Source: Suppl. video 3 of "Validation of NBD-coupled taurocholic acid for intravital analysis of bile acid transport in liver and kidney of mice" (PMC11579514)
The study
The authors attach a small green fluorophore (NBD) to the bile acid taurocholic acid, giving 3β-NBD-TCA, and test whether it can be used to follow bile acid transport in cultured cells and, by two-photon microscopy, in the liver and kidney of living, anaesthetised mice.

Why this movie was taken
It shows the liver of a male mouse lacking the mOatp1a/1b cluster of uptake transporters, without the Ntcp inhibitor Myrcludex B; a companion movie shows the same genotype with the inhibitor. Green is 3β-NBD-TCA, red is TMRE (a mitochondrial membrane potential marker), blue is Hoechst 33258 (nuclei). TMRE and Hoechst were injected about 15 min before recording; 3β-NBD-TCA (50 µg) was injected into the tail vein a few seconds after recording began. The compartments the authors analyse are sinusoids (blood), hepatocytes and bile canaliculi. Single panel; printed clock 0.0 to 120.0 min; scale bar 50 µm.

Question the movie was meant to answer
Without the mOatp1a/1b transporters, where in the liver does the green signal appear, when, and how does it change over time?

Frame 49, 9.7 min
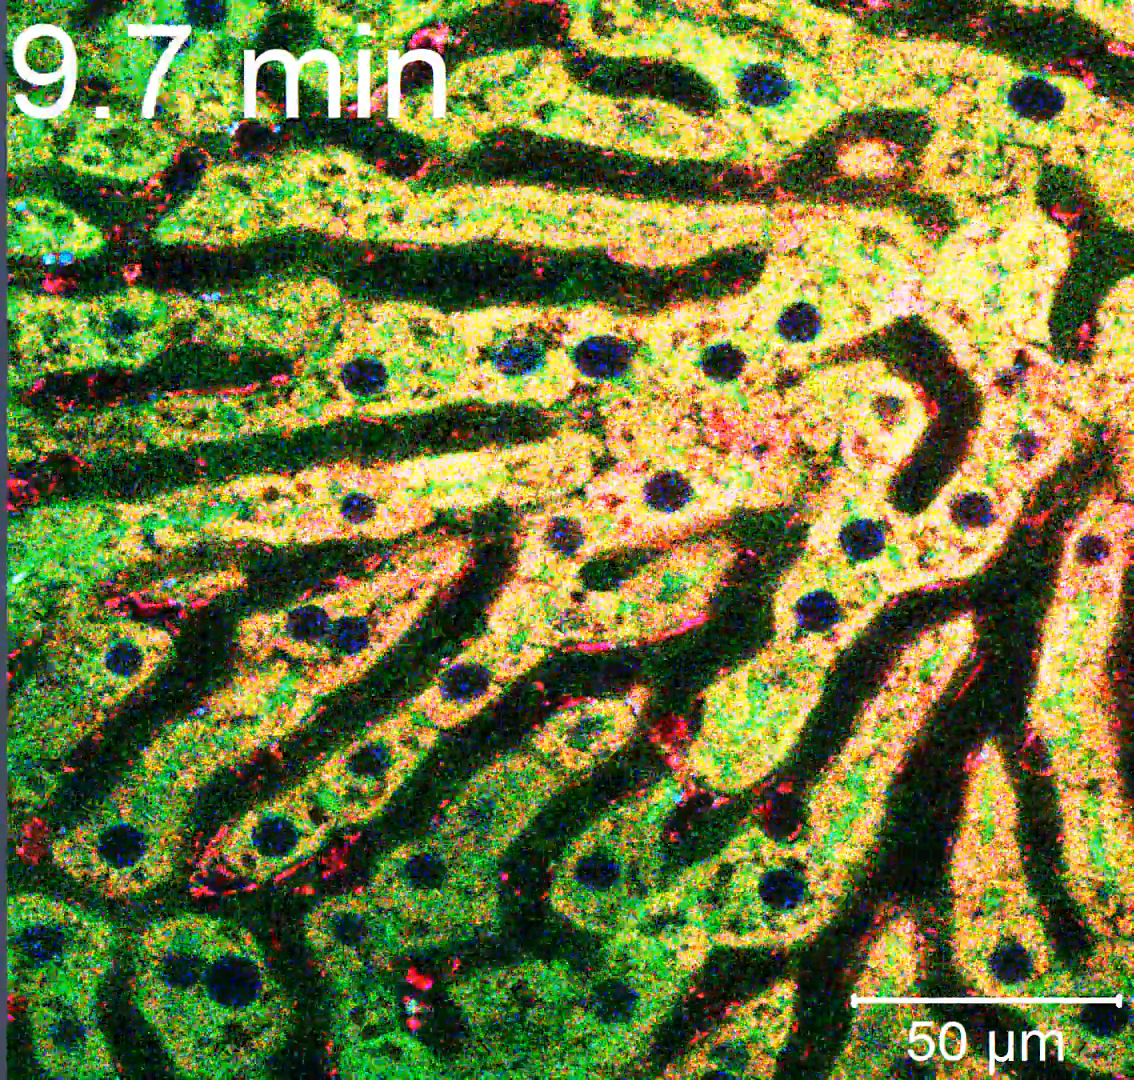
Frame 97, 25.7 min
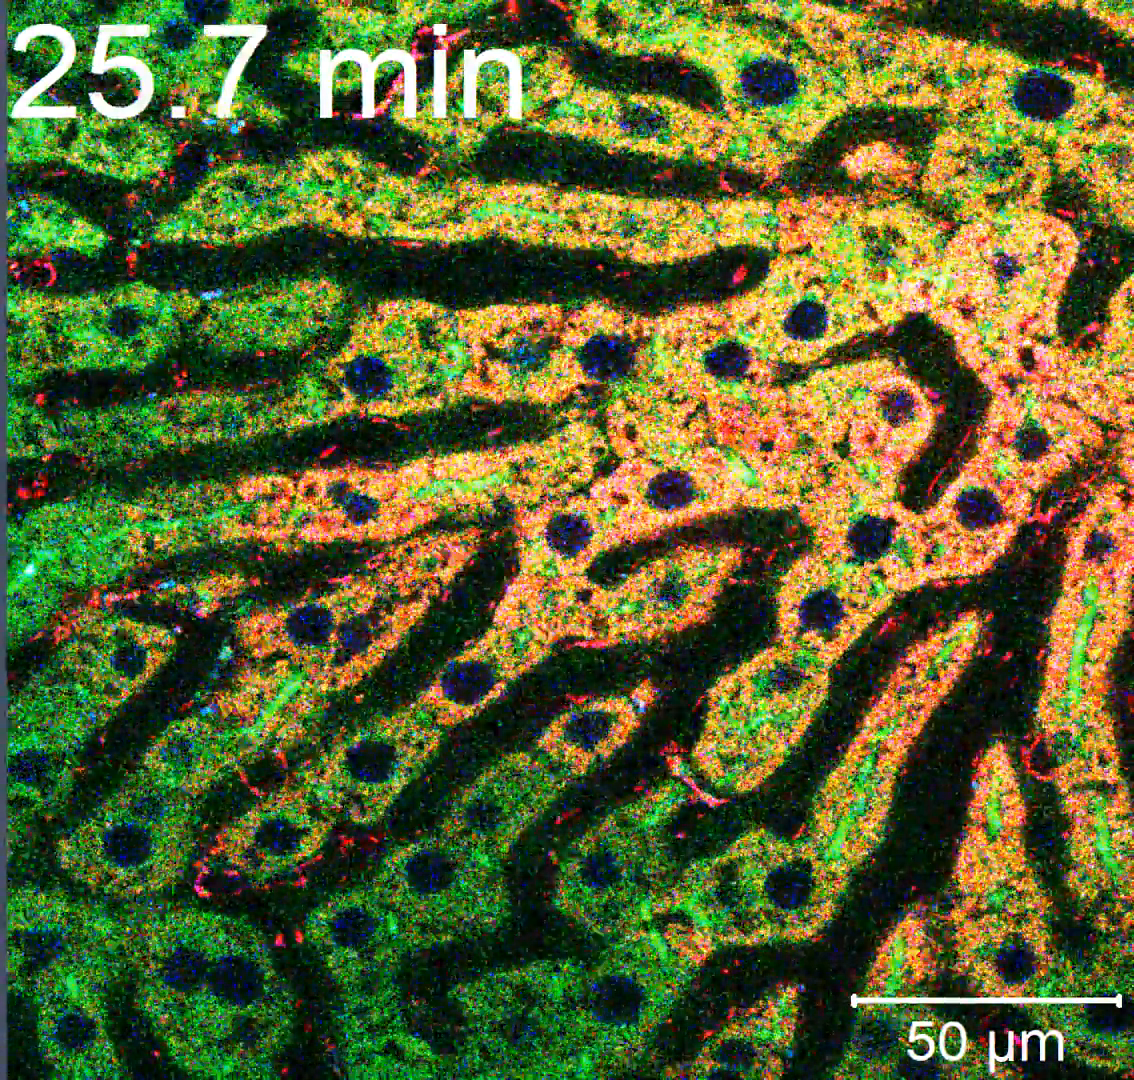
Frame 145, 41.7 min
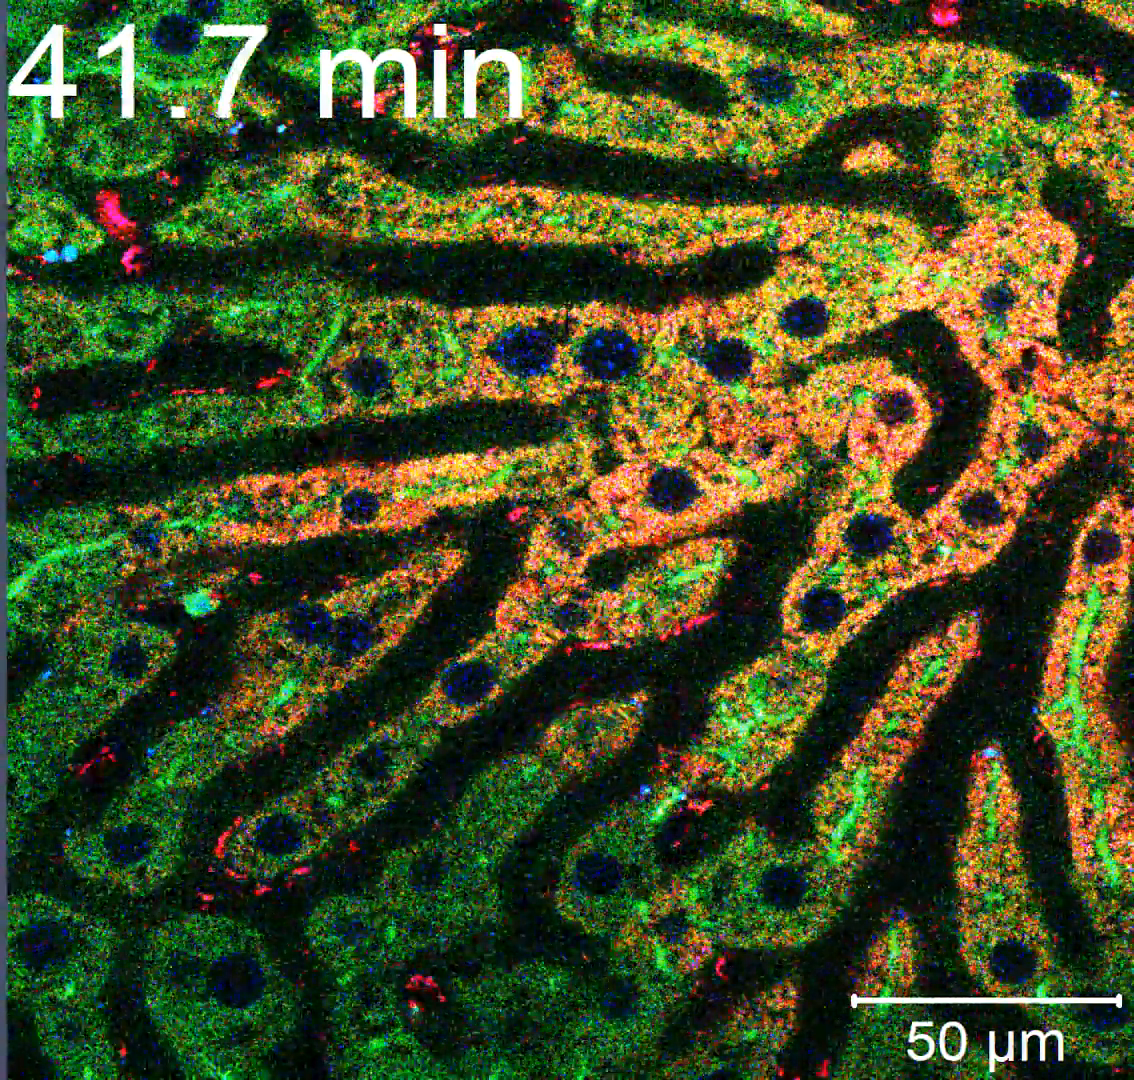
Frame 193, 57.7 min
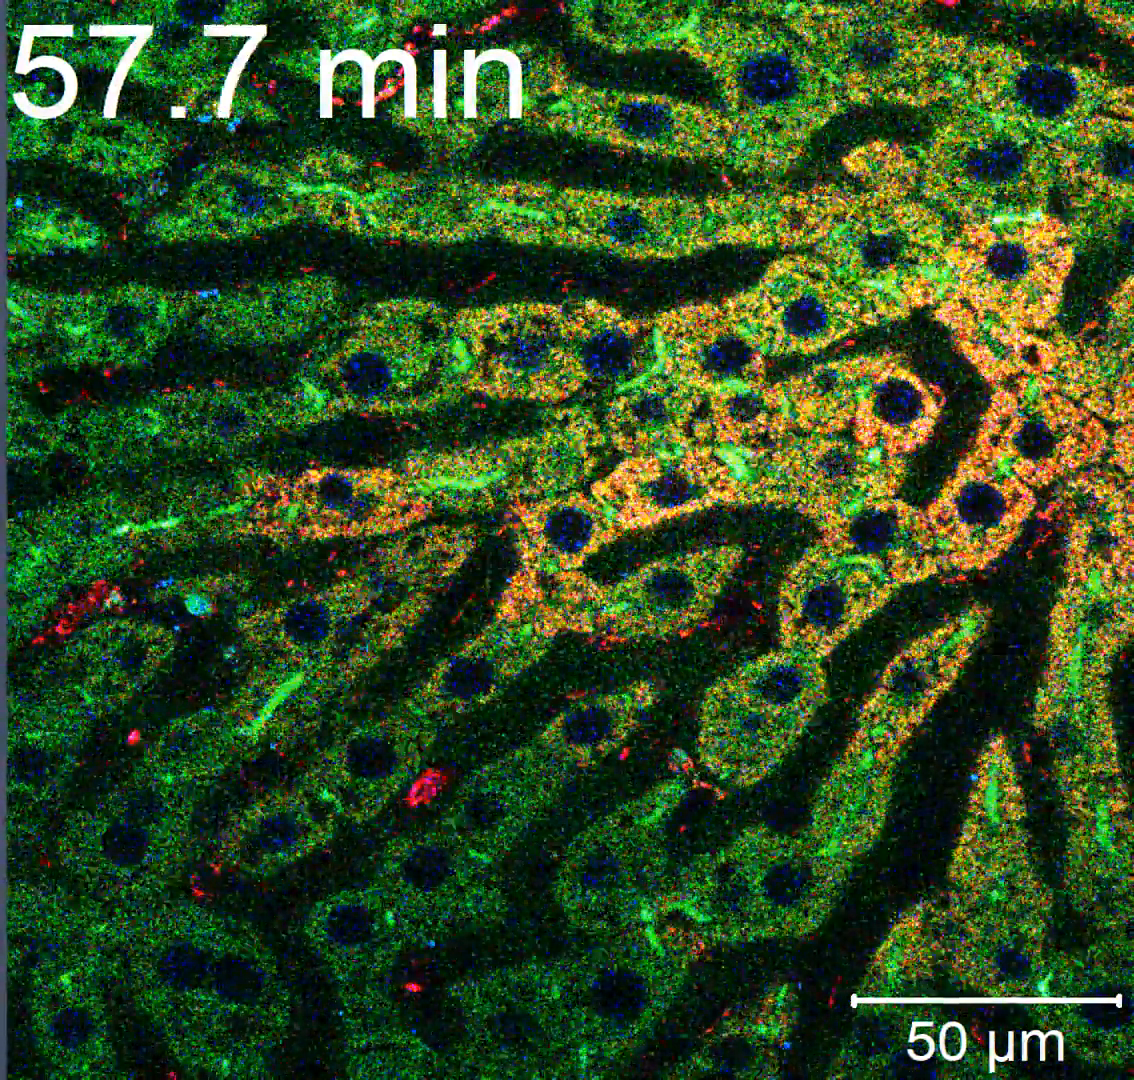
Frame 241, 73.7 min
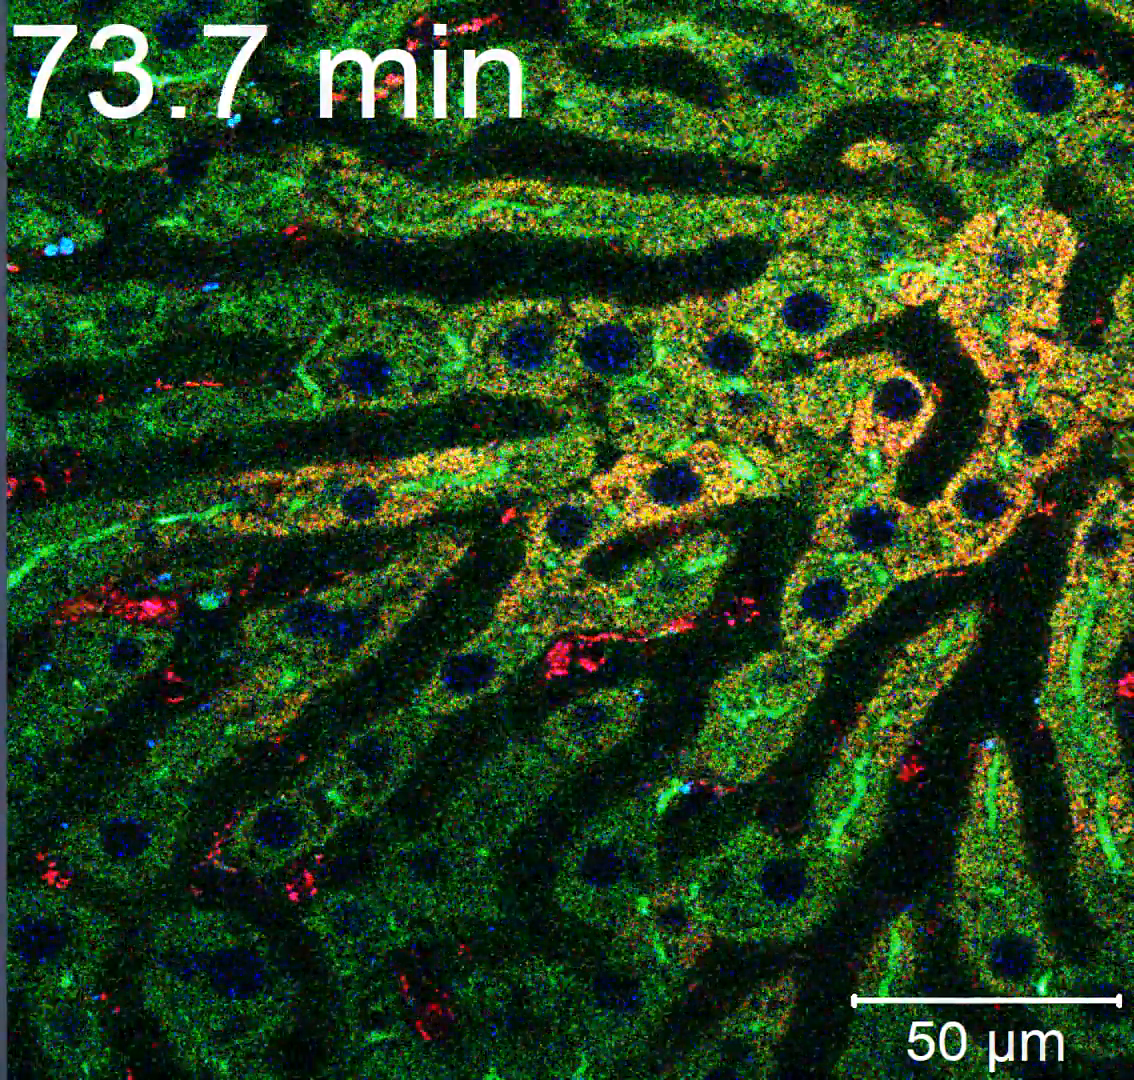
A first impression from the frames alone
Upstream hepatocytes retain the labelled bile acid for two hours while downstream cells nearly empty. The frames show hepatocyte signal near starting level downstream by the end, while upstream cytoplasm remains clearly labelled although blood looks dark throughout. Faster early loading upstream can explain a higher amount but not a slower fractional decline. Inference: zonal differences in binding proteins, export capacity or metabolism, or re-uptake of recirculated label by the first cells to meet portal blood, could produce this. Depth and the imaging-plane changes at 97 to 109 min weaken the last values, but the difference is already present at 73.7 min.

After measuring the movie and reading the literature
Inlet-side liver cells lose bile-acid label more slowly
In one liver field of one mouse lacking Oatp uptake transporters, all areas lost a fluorescent bile acid at about the same fractional rate for 26 minutes, after which areas within about 50 µm of the blood inlet slowed and kept about 37% of their peak gain at 88 minutes, against about 21% further downstream.

What could not be tested comes first: this is one field of one mouse, there is no second movie of the same condition, no movie without TMRE, and only display-scaled pixels.

Liver cells sit in rows along blood channels, so cells at the inlet meet blood first. The label front enters from the right, beside the TMRE-bright cells, so those cells are upstream.

The first reader saw upstream cells keep the bile-acid label while downstream cells nearly emptied. With frames registered, canaliculi masked and each area's own starting green removed, the difference is there, but smaller and later. Low- and high-TMRE areas hold 0.709 and 0.685 of peak gain at 26 minutes, then 0.343 and 0.446 at 58, and 0.218 and 0.344 at 88. Half-times are equal to 26 minutes (33 and 32) and then 33 against 56. By position, 38 areas near the inlet keep about 0.37 and 40 far areas about 0.21. TMRE has no positive effect once position is included. Downstream cells are not empty: raw green is 1.9 times its start, much as upstream (1.77), a similarity that counts against the claim.

Simple artefacts do not account for it. Fading bleed-through works in the wrong direction. At most 3% of green pixels saturate. Nuclear Hoechst does not fade more downstream, although the brightest red structures do.

The controls are mixed. Wild type ends with equal leftover, +15 in both zones, but shows a weak transient of the same sign. Wild type with Myrcludex shows a weak late effect (0.166 against 0.221), larger if the display is compressed (0.076 against 0.146). So dependence on Oatp loss is not established. In OatpKO with Myrcludex, green climbs by 28 in TMRE-rich and 11 in TMRE-poor cells; if that were a TMRE product rather than slow uptake, most of the difference here would go. Retention also tracks how much TMRE a cell keeps (rho 0.79), and the map is patchy.

Mechanism is untested. Returning label caught first through Ntcp, slower export and lost hand-over downstream all fit; late blood shows no clear excess.

The source paper pools hepatocytes. Fig. 6B shows a slow tail after Oatp loss, while the text says kinetics were not relevantly altered. Position in the lobule is not reported. Searches found no such report, though only the source paper was opened. It is a lead for more lobules and TMRE-free controls.

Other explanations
1. TMRE-linked green. Fading bleed-through works the wrong way. A green product that grows as TMRE is lost is the strongest rival: if all the late rise in OatpKO+Myrcludex (+28/+11) were non-NBD, the residuals here (+46/+23) would shrink to about +18/+12, or 0.13/0.10 of peak, and the difference nearly goes. Against it: total late gain in WT is only +15/+15. That comparison assumes similar display scaling between movies, which is unverified. Probability 0.2.
2. Peak clipping or compressed display. Green saturation is 3% or less; the upstream peak gain would need to be 214, not 134. Probability 0.05.
3. NBD quenched by TMRE, then restored. WT has a TMRE gradient yet ends equal, but its label is mostly gone by then and it shows a weak transient, so the control is partial. Probability 0.1.
4. Focus, depth or optical loss downstream. Nuclear Hoechst and the equal early fractions argue against; the dimmer red structures downstream argue for. A plane shift near 30-37 min, when the zones part, is possible. Probability 0.12.
5. Saturated export in more loaded upstream cells. Expected early, not after 26 min. Probability 0.1.
6. A local cluster of cells rather than zonation: the map is patchy and some lower-right TMRE-rich plates near the inlet vessel lose label normally. Not excluded; one field cannot decide.
Rivals overlap and do not sum to one.

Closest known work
Nearest paper opened: PMC11579514, the source. Same movie, pooled hepatocyte curve with a slow tail. Left as new: where in the lobule the tail sits and when the zones part.
Seen as abstracts only, not opened: PMC5316407 (two-photon kinetics of fluorescent cholic acid derivatives; compartment half-lives, no zonal retention mentioned); PMC11628858 (hepatocyte hopping, efflux by Mrp3 and re-uptake by Oatps in sequential hepatocytes, for sorafenib-glucuronide); PMC10871794 (zonal bile acid transporter abundance in human NAFLD); PMC10902380 (periportal and pericentral mitochondria differ). Because these were not read in full, a report of zonal retention inside them is not excluded.

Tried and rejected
Downstream cells back at starting level: rejected (1.9 times). Slower fractional loss from the start: rejected (equal to 26 min). TMRE content as the driver: not supported once position is included. Frame duplication: none (smallest neighbour difference 21 grey levels). Clipping: too small. My first version said the effect is absent in WT; narrowed, because WT has a weak transient and WT+Myrcludex a weak late effect that grows at display power 2. Movie ratios look compressed against Fig. 6B, so power above 1 is plausible. The 97-109 min plane shifts were avoided by ending at 90 min. A check (loading and drift) returned nothing and a check failed; replaced by checks. Kidney movies not opened: they cannot test liver zonation.

